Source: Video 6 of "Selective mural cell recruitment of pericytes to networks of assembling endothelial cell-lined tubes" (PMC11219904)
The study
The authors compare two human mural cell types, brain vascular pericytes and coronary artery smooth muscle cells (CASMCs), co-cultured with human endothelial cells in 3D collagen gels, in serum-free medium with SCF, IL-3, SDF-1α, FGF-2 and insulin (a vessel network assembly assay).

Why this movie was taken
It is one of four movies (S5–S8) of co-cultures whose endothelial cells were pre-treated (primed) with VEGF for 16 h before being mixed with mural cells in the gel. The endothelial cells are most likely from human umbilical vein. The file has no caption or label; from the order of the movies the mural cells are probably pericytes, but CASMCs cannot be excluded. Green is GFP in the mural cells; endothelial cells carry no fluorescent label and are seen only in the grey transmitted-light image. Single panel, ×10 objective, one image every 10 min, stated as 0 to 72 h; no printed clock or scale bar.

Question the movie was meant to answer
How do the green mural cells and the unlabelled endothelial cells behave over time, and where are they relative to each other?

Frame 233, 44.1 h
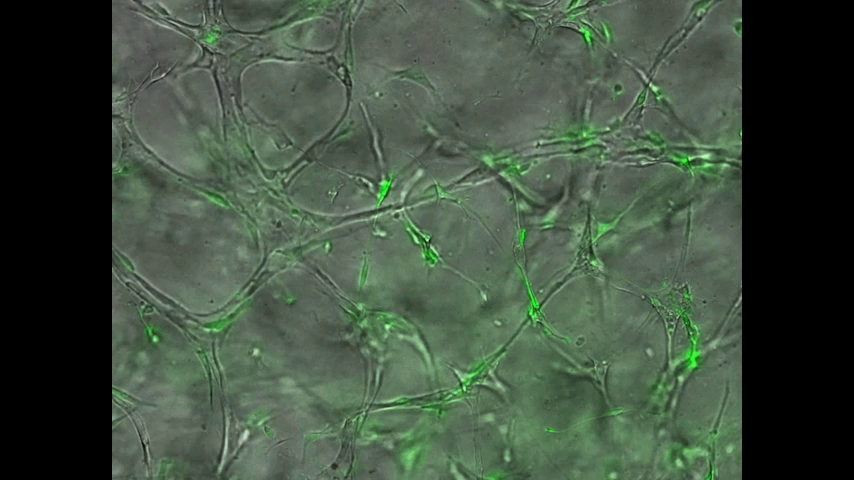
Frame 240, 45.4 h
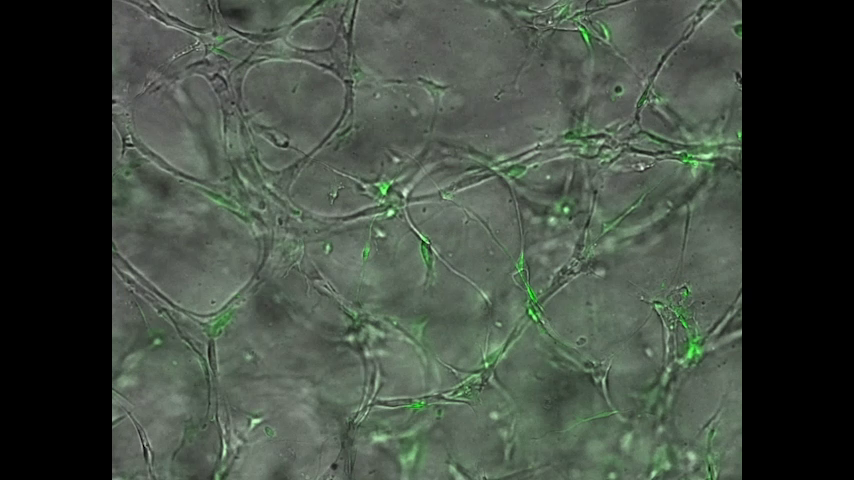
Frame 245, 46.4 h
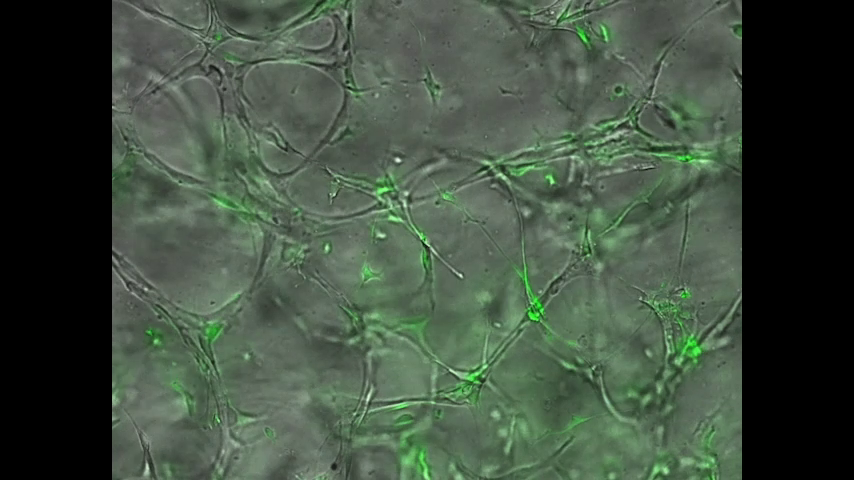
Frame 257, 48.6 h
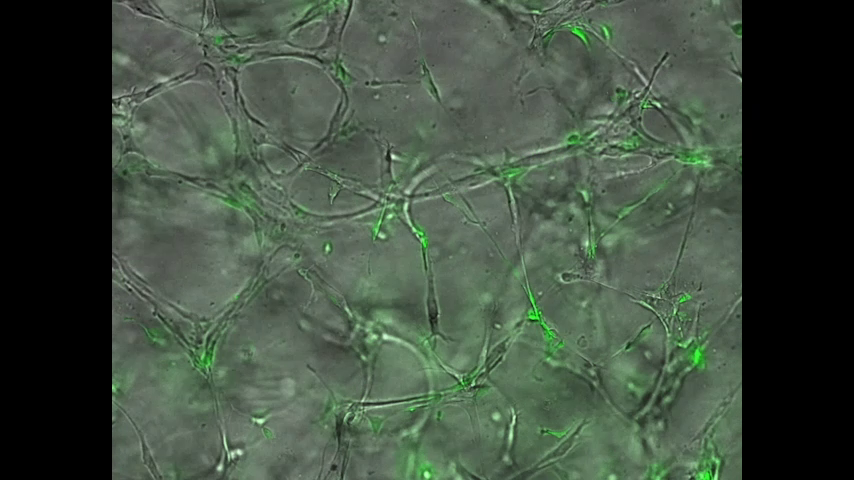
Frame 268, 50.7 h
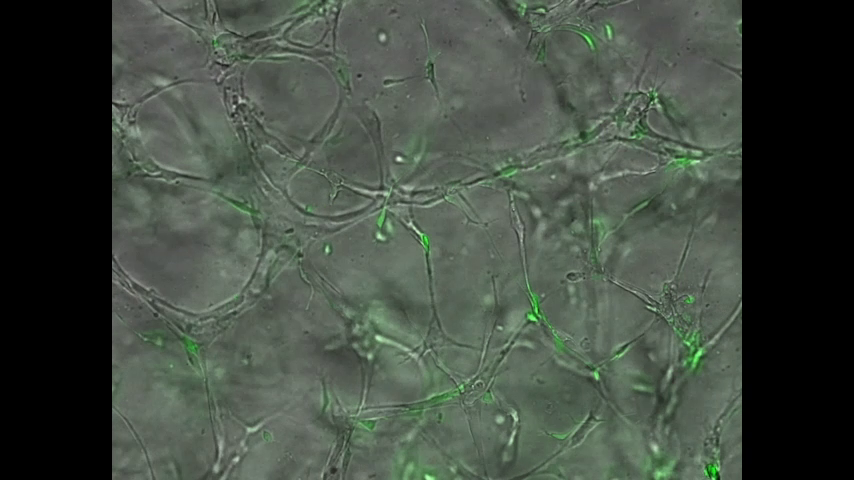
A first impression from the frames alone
Mural-rich nodes persist while the links attached to them turn over. Seen: GFP stays at the central junction from about 44 h to the end, at the apex from about 46 h, at the clump throughout, and at the upper-right loop cluster from about 57 h, although several links attached to these places break and re-form. Earlier notes stress that mural contact did not save links. Inference: mural cells may fix the positions of nodes without stabilising edges, so the network changes its wiring around fixed anchors. Known work ties pericytes to matrix deposition, which could anchor a node. The reverse causality is equally possible: mural cells may simply accumulate where nodes are already stable. One spindle cell does shift to a lower joint at about 51–55 h, so the rule is not absolute.

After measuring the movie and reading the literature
Support cells do not measurably anchor vessel junctions
Green support cells linger at some meeting points of a growing vessel network while nearby links come and go, but of the four places named only two hold both cells and position to the end, and junctions with green cells did not last measurably longer than junctions without.

The decisive test, survival of junctions that already carry GFP against junctions of equal arm number without it, came out against the claim; ablation cannot be done here. In this movie 26 of 86 GFP-positive detections were re-found after 6.8 h against 19 of 79 GFP-negative ones, a matched difference of 0.06 (-0.08 to 0.22). Three pericyte movies together give 0.05 (-0.04 to 0.14), and two movies with nearly immobile mural cells give 0.14 (0.01 to 0.24).

What is seen: links break and re-form around the named places. Of the four places, two, the central junction and the upper-right loop, hold GFP and position to the end. At the central junction part of the signal is a static spot and out-of-focus bodies, and the main strand preceded the GFP. At the upper-right loop the late cells are rounded. The clump keeps GFP, but it shifts from an upper to a lower site. The apex contradicts the statement: GFP was present from about frame 170-185, the right-hand link was lost while it was there, then GFP left and the remaining arms came apart.

Both conditions the first reader set for refutation occur at least once. The lower joint was GFP-poor for about 14 h (frames 185-260) and stayed a joint, though it had GFP when it formed and a GFP cell came near later. The left Y stood before its GFP came and remained recognisable for a while after it left. A GFP-carrying lower-left joint fell apart.

Against my reading: node estimates are all at or above zero, GFP is commoner at detected nodes than mid-link, S5 GFP-positive positions stay on the network more often at 13.6 h (0.47 v 0.24), and GFP-positive links persist less in S6 and S5. The inert-cell movies lean the same way, so bias from cell-body texture is enough, but the detector re-finds only 55% of nodes two frames apart and a modest effect could be missed.

The paper reports pericyte recruitment and CASMC inertness, with end-point coverage, tube size and matrix. The same laboratory describes pericytes migrating along remodelling tubes, which fits the cell sliding from the apex. Inference: pericytes travel and pause on a changing network, and selected places gave an impression of anchoring. Why they pause is untested.

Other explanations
1. Mural anchoring of nodes, about 8%. For: two of four named places; apex's remaining arms went as GFP left. Against: apex right link went while GFP was present; no matched advantage in pericyte movies. Immobile CASMCs could in principle also anchor; this is not tested separately from texture bias.
2. Mural cells accumulate at already stable nodes, about 17% as a leading cause. For: left Y, central and upper-right joints or strands precede lasting GFP. Weak: GFP- nodes gain GFP 17% of kept (n 24) v 8% of lost (n 85) in S6, 11% v 11% in S5, 8% v 6% in S2.
3. Detection artefact: mural bodies add texture, creating false branch points and persistence. Likely contributor to the numeric node difference, inferred from CASMC movies; not directly measured. It does not explain the GFP cells seen.
4. Dead or rounded cells and debris read as anchors: probable part of the central and upper-right signals; no viability marker.
5. Drift, bleaching or display scaling: scaling fluctuates, handled by per-frame normalisation; movies were stabilised by the authors.

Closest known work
Nearest: PMC9441561 (opened by keyword), same-lab review: pericytes migrate along the abluminal tube surface while tubes remodel and basement membrane forms. Same: moving pericytes on a remodelling network, as at the apex. Differs: no node or link survival in passages read. Left as new: only a null, descriptive node comparison.
PMC11560913 (opened by keyword): same-lab co-culture; tubes become wider and unstable at or beyond 5 days; pericyte TIMP-3 raises branching. Differs: later times, no node tracking in passages read.
PMC2688382 (opened by keyword): mural/endothelial time-lapse; branched junctions form, then networks stabilise. Differs: no node-specific mural role in passages read.
PMC5862523 (abstract only): junctional pericytes are a recognised class in retina; no anchoring test in the text seen.
PMC7921774 (abstract only): endothelial cell-cell junctions, not branch points; not a true match.

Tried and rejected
Patch cross-correlation over 6.8 h, stratified by texture: no positive GFP effect in S6/S5/S2, but positive in S7 (+0.19) and S8 (+0.05), so the test can detect persistence. Branch-point persistence at 6.8 and 13.6 h, with location-clustered bootstrap and a 2-frame control, then with earlier GFP and arm matching. Limits: the control re-finds only 55% of nodes; 6.8 h re-finding (about 0.2-0.3) is close to chance for skeleton points (0.16); the same place contributes at several times; one focal plane. Lower persistence of GFP+ links was considered as a separate finding and set aside: thin motile mural processes are themselves skeletonised, S2 shows no difference, CASMC movies lean the same way without excluding zero.

